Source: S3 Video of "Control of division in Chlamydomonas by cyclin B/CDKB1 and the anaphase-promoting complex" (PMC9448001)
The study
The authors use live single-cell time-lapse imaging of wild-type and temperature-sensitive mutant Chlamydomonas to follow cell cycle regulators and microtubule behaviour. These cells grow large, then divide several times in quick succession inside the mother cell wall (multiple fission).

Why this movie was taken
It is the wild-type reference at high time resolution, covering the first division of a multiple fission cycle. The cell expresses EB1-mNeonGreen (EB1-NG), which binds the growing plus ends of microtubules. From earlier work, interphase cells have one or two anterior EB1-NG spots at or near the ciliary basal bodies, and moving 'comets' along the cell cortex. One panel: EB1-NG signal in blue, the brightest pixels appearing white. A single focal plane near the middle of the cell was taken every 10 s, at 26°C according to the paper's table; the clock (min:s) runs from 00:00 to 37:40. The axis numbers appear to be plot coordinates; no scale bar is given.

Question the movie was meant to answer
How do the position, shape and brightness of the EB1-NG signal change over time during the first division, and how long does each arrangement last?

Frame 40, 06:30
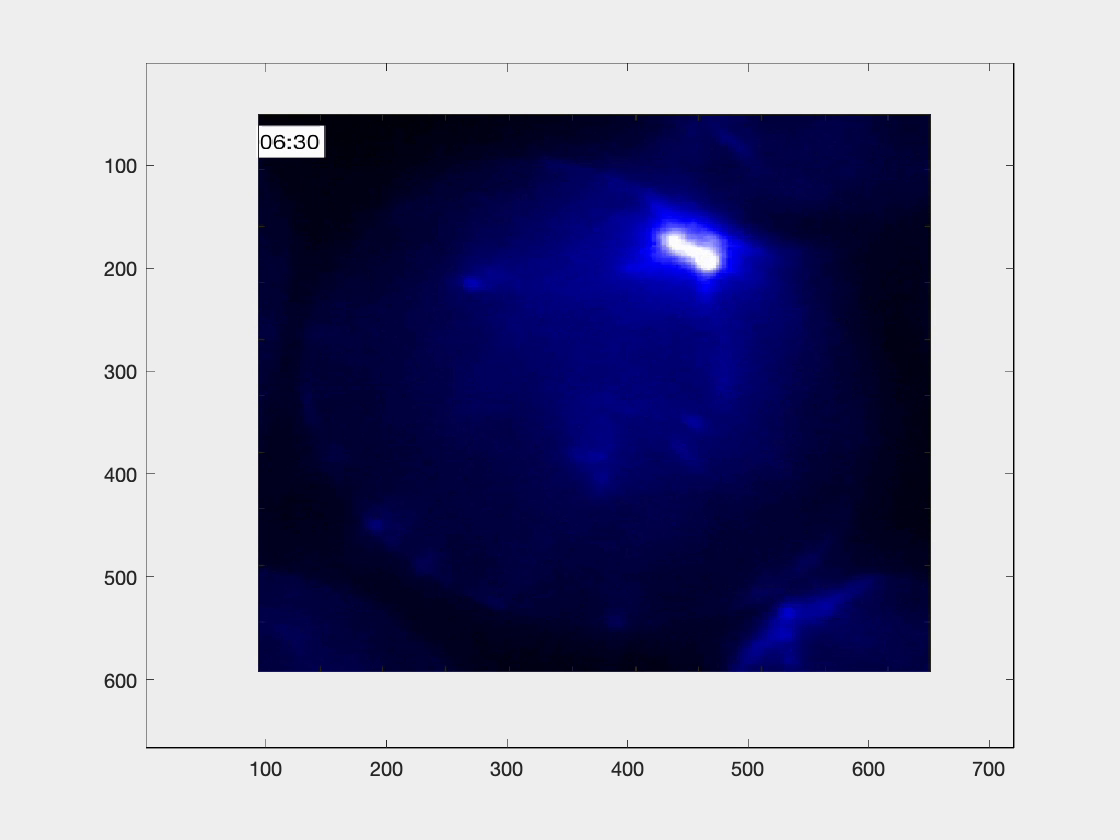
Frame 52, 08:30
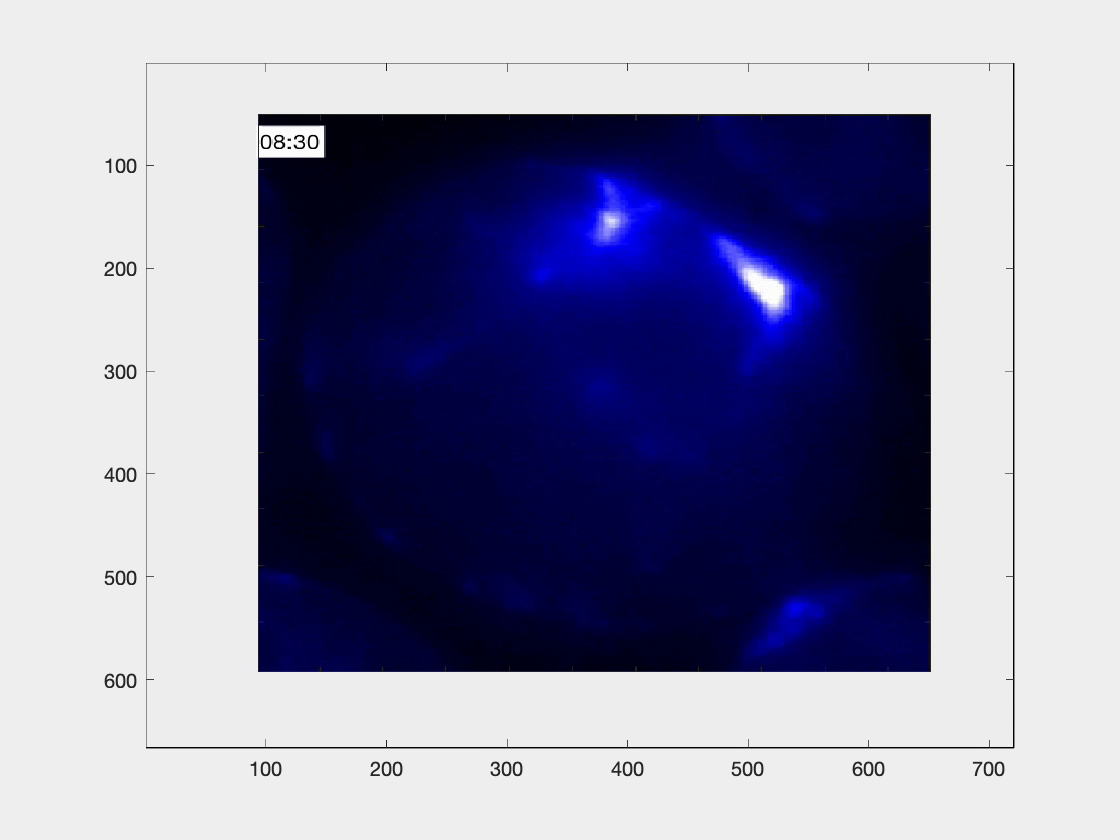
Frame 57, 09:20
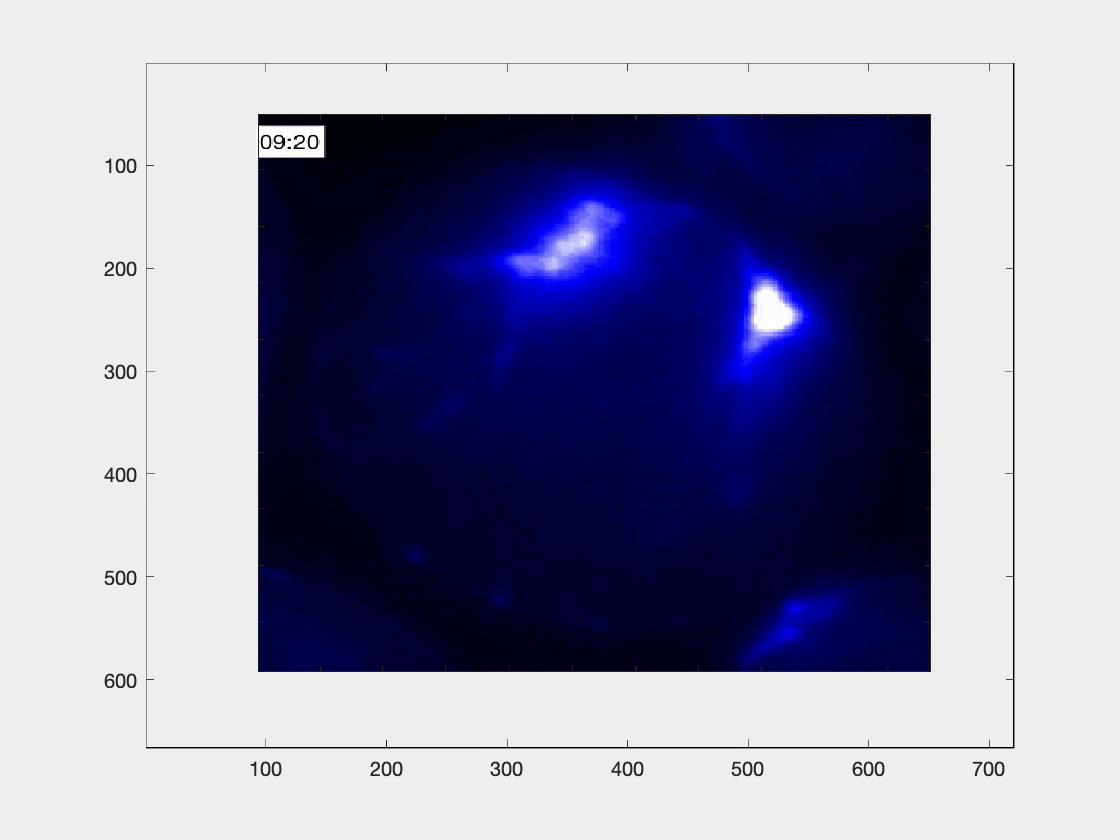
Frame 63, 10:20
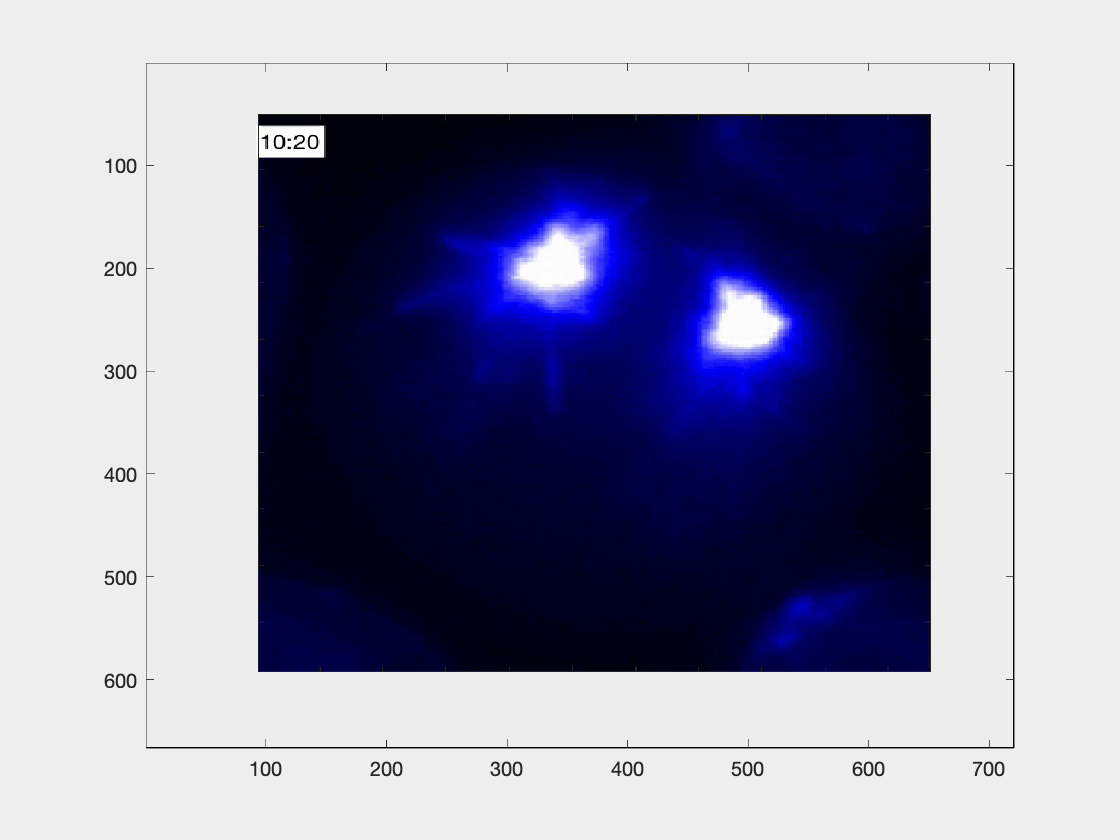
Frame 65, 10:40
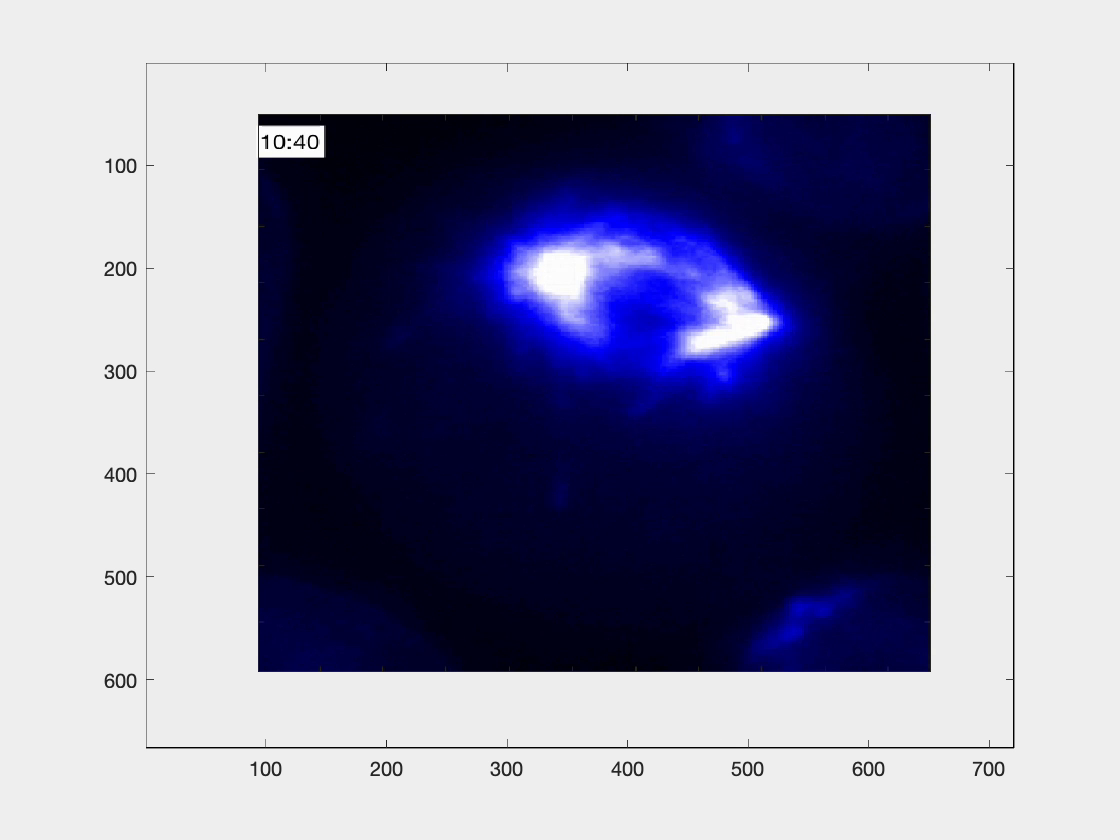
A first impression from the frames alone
The asters avoid the space between them, then bridge it within about 20 s as a shell with a dim centre. Seen: from 09:20 to 10:20 rays leave the centres mainly outward and posteriorly, leaving the facing zone almost empty. By 10:40 arcs join the poles around a dim interior, while pole separation changes little; the interior is filled later. Known: the Chlamydomonas nuclear envelope stays largely intact with polar openings. Inference: a barrier may be lifted abruptly, or plus ends may first grow over the nuclear surface before entering. The outside-then-inside order would distinguish spindle assembly routes.

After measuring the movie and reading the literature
Algal spindle bridges the nucleus in half a minute
In one dividing green algal cell, the two microtubule centres showed no visible fibres in the space between them for most of a minute, and then fibres joined them and filled that space within about 30 seconds; other cells suggest that the space holds the nucleus.

What could not be tested comes first. This movie has no nuclear or envelope marker and one focal plane, so neither the lifting of a barrier nor a true shell can be shown. The only proxy, CYCB1-GFP in S9, does not disperse when the spindle forms, which does not support sudden leakage, though it may be held by the spindle.

What is seen concerns one cell. After the anterior focus splits, each half grows fibres, yet thin-line filtering finds almost none in the space between them in five of five frames from 09:20 to 10:00 (0.0-0.4% against 9-13% beside the foci). This holds at three thresholds, and a synthetic ray of 20 grey levels would have been detected in all five; one of 10 levels would not. Short inward spikes appear at 10:10, an anterior arc spans the gap at 10:30, both sides are joined at 10:40, and the spindle is nearly full by 11:00. The foci keep their spacing.

Several measurements go against the first description. The gap is as hazy as the flanks, rays are not mainly outward, and a faint anterior arc is present earlier. The dim centre is slight, with only 10:50 (0.78) outside the later range of 0.84-0.99, and fibres are inside by 10:40.

Is the gap the nucleus? In S9, CYCB1-GFP, presumed nuclear, is brighter between the foci than outside them in seven of seven cells with two resolved foci, and EB1 rises there within one minute in the same seven. The eighth cell was unresolved and showed no rise. Placing a nucleus in the S3 gap is inference from those cells. Hollow spindles are clear in two of eight, marginal in two and absent or unclear in four, so outside-then-inside assembly remains a possibility only. Chromosomes or bowed bundles could give the same look. S4 and S8 are too slow.

The source paper reports pole splitting, spindle nucleation and timing. Fig 6 shows the 10:30 arc and skips the next two frames; Figs 7, 11, 12 and S7 Fig show coarser views. In Volvox, asters flatten against the nucleus, tubulin enters and fibres then emerge near the centrosomes while the envelope persists. What remains new is fine timing in one Chlamydomonas cell of a known kind of semi-closed spindle assembly.

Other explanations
Rival 1: plus ends grow first along the nuclear edge, then inside. For: anterior arc first at 10:30, shallow dip at 10:50; S9 H centre 36 against rims 102/105, then 67 against 103/89, then no dip; E 44 against 87/71, then 62 against 101/72, then no dip. Against: clear in 2 of 8 S9 cells, absent or unclear in 4; interior fibres already at 10:40 in S3; single plane. About 0.2.

Rival 2: bundles inside the nucleus that bow outward or go round chromosomes, hollow without any outside-first order. For: hollow look lasts about 1-2 min in S9 H and is seen in Fig 12. Against: no DNA marker, so untested. About 0.5.

Rival 3: hollow produced by the focal plane or sampling. For: single plane in S3, hollow in only 2 of 8 S9 cells. Against: those two are z-projections. About 0.3.

Rival 4: no barrier; nucleation or growth simply increases. With the cell about 15 micrometres wide (estimated from the Fig 12 bar, not S3), half the gap is about 2.5 micrometres, crossed in 10-20 s at about 0.13-0.25 micrometres/s, plausible as ordinary growth. EB1 also moves from cytoplasm to spindle at this time (Fig 11, S7 Fig), so global regulation may suffice. Against: rays form on other sides during the preceding minute. About 0.25.

Rival 5: splice or display artefact: below 0.02.

Rivals 1-3 concern the hollow and are judged separately from the barrier question.

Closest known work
Nearest: PMC9026201 (opened passages), Volvox carteri live imaging. Same: cytoplasmic centrosomes, aster sides facing the nucleus flattened, tubulin enters, spindle fibres emerge near the centrosomes, envelope persists. It also states, citing electron microscopy, that the Chlamydomonas envelope does not break down before spindle formation and has polar fenestrae. Different: another alga, tubulin not EB1. Left as new: only the 10 s timing in one Chlamydomonas cell and the one-sided first arc; the shell-then-fill order is not established.

PMC10216430 (opened passages), Dictyostelium semi-closed mitosis, timed with a soluble nuclear marker. Different: permeabilisation precedes centrosome duplication.

PMC4888484 (opened passages), review: Chlamydomonas basal bodies move to opposite sides of the nuclear envelope; no live timing.

PMC9448001, source paper (opened): the same sequence of steps without the bridging order.

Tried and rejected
Plain intensity as a test of 'almost empty': rejected, haze fills the gap; ridge coverage used, with thresholds varied and synthetic rays added. Poles meeting: rejected, spacing steady. CYCB1-GFP release as a permeability test: no dispersal, but weak because of spindle-shaped retention and varying display scale. S4 and S8 as tests of the shell: too slow. My earlier '8 of 8' for nuclear position: narrowed to 7 of 7 cells with two resolved poles, with cell C set aside. Time-averaged S3 frames to locate the nucleus: only a suggestive dim lens, not used.

